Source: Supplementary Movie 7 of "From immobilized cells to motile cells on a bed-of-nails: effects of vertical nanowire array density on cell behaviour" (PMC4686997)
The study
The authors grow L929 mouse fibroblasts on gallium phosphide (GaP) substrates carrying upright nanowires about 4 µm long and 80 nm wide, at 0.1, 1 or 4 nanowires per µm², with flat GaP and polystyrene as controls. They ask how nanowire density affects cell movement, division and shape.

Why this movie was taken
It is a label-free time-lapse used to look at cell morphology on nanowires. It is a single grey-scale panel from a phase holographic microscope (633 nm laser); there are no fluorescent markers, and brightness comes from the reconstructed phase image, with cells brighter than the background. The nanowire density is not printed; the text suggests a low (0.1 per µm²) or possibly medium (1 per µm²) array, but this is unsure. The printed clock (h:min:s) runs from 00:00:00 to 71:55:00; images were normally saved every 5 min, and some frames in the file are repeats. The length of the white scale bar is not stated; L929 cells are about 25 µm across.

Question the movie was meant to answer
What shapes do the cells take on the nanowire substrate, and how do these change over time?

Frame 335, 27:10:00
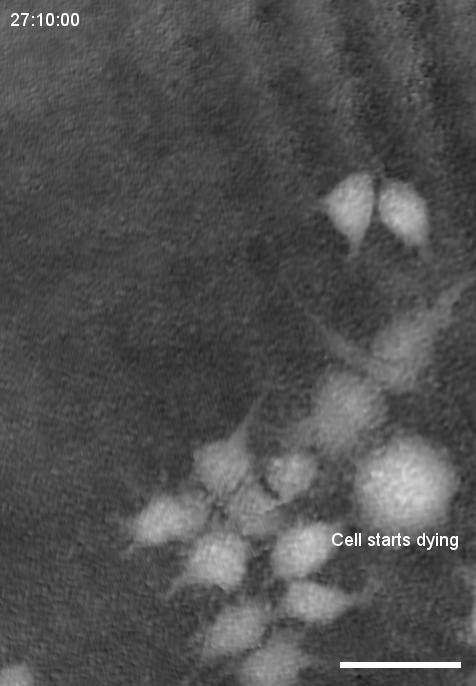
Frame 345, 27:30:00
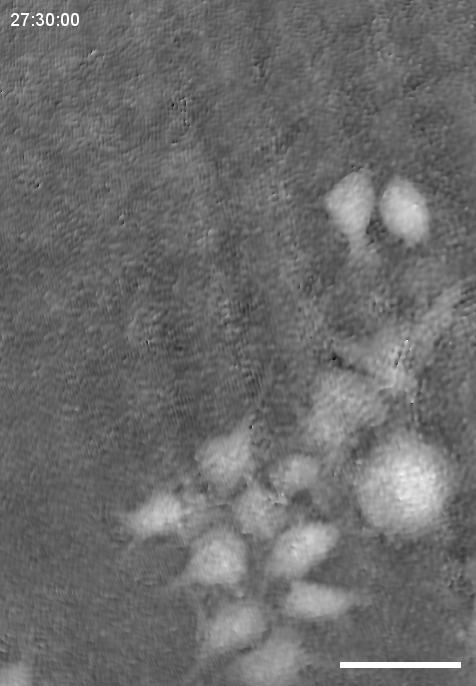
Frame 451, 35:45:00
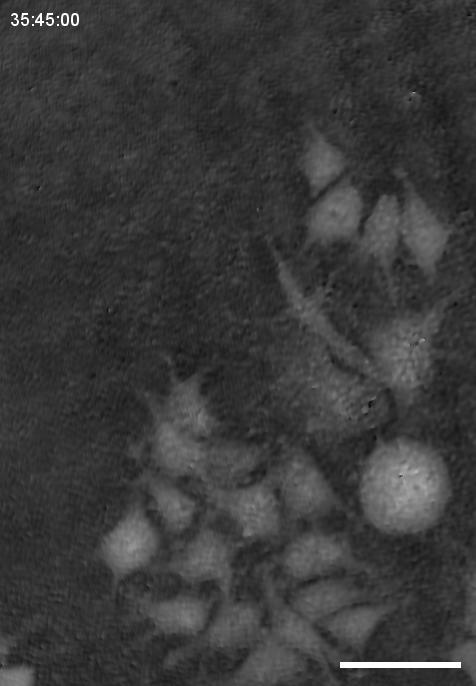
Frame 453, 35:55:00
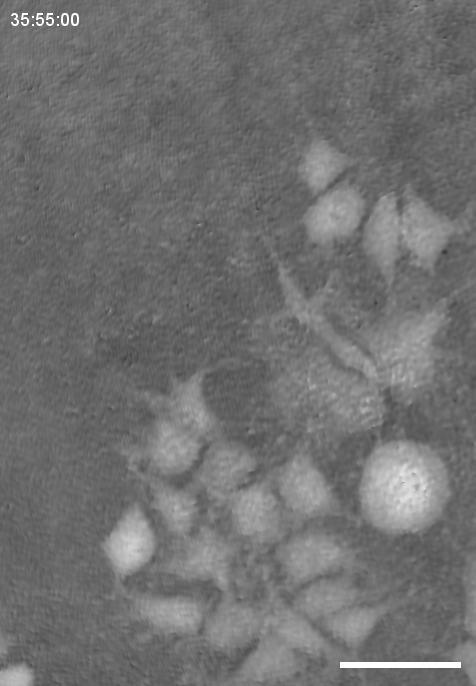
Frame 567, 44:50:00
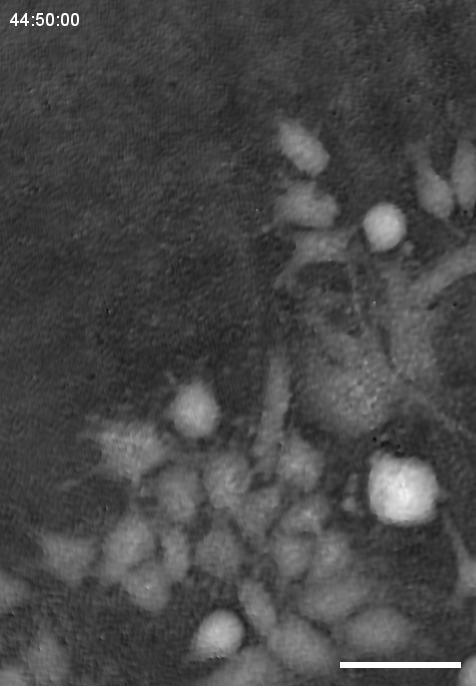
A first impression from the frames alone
The same build order in two long cells: a thin anchored thread first, then cell body moves into it. Seen: both cells first show only a thin thread (29:10 in the first; 57:45 to 60:15 in the second, below which sits a teardrop body). The thread later becomes a thick shaft (32:55 to 35:05; 65:50 to 71:55). In the second cell the base narrows as the shaft thickens, so the thickest part ends far out along the former tail. Established: fibroblast tails are usually thin, tense and short-lived, and the body normally pulls them in. Inference: the far adhesion outlasts the near ones, so cortical tension moves cytoplasm outward along the process, and the cell becomes rod-shaped and relocates along its own tail. The same order in two cells about 30 hours apart makes an isolated accident less likely. Overlapping neighbours at both bases limit certainty.

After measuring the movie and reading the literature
One cell slides into its own long arm
On a sparse bed of nanowires, one mouse fibroblast grew a very thin arm over 120 µm long and its main body then appears to have moved about 35-40 µm out into it; a second cell thickened its arm but later lost it.

The first reader proposed that two fibroblasts each lay a thin thread and then move their body into it. A thread that later thickens is real in 2 of 2 cells. Relocation of the bulk is supported in only 1 of 2.

The tests that went against the claim come first. Total signal at the base of the late cell does not fall as its shaft grows, which is the reader's own criterion for refutation. The early cell shows about fivefold thickening in mid-process but no outward peak, no loss at the base, and a return to a faint process by about frame 490. Its thread also swung sideways early on, so it was not firmly anchored. Another cell withdrew its thread.

For the late cell, frame-by-frame views explain the missing loss. The teardrop body has its own rounded lower edge until frame 755. A second cell then moves up from below, and from 765 the two lie side by side with a notch between them. This newcomer becomes the base, and later rounds up and divides while the shaft stays in place. The authors' outline leaves it out. The shaft is therefore probably the whole former teardrop cell.

The measurements fit. The thread advances about 83 µm in some 6 h. The thickest part then shifts about 35 µm outward. Shaft signal rises from 0.11 to about 0.80 of a reference cell, close to the 0.84 of teardrop plus thread before. The intervals are wide and the reference itself drifts by about 43%, so this is agreement and not proof of conservation. Within single frames, which need no reference, the shaft/base ratio rises from 0.14 to 1.03.

The cause is untested. No label shows the nucleus or adhesions, so far adhesion outlasting near adhesion, tension and wire anchoring are guesses. A push from the arriving neighbour is possible. 'Tail' is misleading, because the process grows actively outward, as the authors say.

The paper marks both cells and reports ever longer protrusions from pinned bodies. It plots extreme elongation, tracks only 20 h and sums up 0.1 per µm² as no migration. It does not describe body transfer. Mutant fibroblasts that pull their body along a single long extension are known, as is migration along fibres. What remains is one apparent case in one recording: Movies 3 and 6 are the same recording, and the flat controls end too early to test whether nanowires are needed.

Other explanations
1. The teardrop remains as the base cell and its arm thickens by growth or flow (about 20%). For: base signal does not fall, and shaft plus base rises from 0.84 to 1.61 of the reference. Against: a second cell is seen arriving at 755-761, with a notch between the two at 765-783, and the base rounds and divides without the shaft being drawn in. Fibroblasts can keep thin fibres in mitosis, but a shaft about as heavy as the base cell (ratio 1.03) would be unusual (inference).
2. A separate cell crawls over an existing thread (about 7%). Against in cell 2: teardrop and thread are continuous at 711-763. Open in cell 1, which lies among two neighbours.
3. Contrast or focus artefact (about 3%). Against: the change is local, shape changes as well, and the within-frame shaft/base ratio rises.
4. Pushing by the arriving neighbour. Its arrival (755-761) coincides with the start of thickening, so it may contribute. It cannot explain thread growth, which came earlier.

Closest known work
Nearest outside paper: PMC7407199 (opened by passages). Nckap1-null mouse fibroblasts make a single elongated extension, anchored at the tip, 'pulling the large body along' on collagen. Same: one long protrusion, then the body follows. Differs: mutant cells, flat coated surface.
PMC9982589 (opened by passages): cells on suspended fibres, protrusion cycles and stick-slip movement. Differs: glioblastoma cells with a fibre as track.
PMC4282547 (opened by passages): same group, L929 on nanowires, low motility and division faults; this sequence not in the passages read.
PMC4686997 (source, opened): the same two cells, process growth only.
PMC4245908: abstract opening only, neuronal nucleus entering a leading process. Kim et al. (HUVEC on sparse nanowires), cited by the source, was not found in the search.
Left as new: 1 apparent case, between the cell's own divisions, in wild-type fibroblasts described as pinned on sparse nanowires.

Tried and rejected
Unscaled brightness alone: rejected, frame contrast varies. Loss at the base as a test of transfer: ran, and came out against, but is confounded by the neighbour. Movie 6 as independent: rejected, same recording; there a broad cell sends out a thread at 25-35 h and withdraws it by 40 h, and a rod-shaped cell at 35-40 h rounds up, not measured. A spindle cell here at 595-615 also loses its thread by 643, so threads need not end in relocation. Flat GaP to 20 h as negative control: too short.

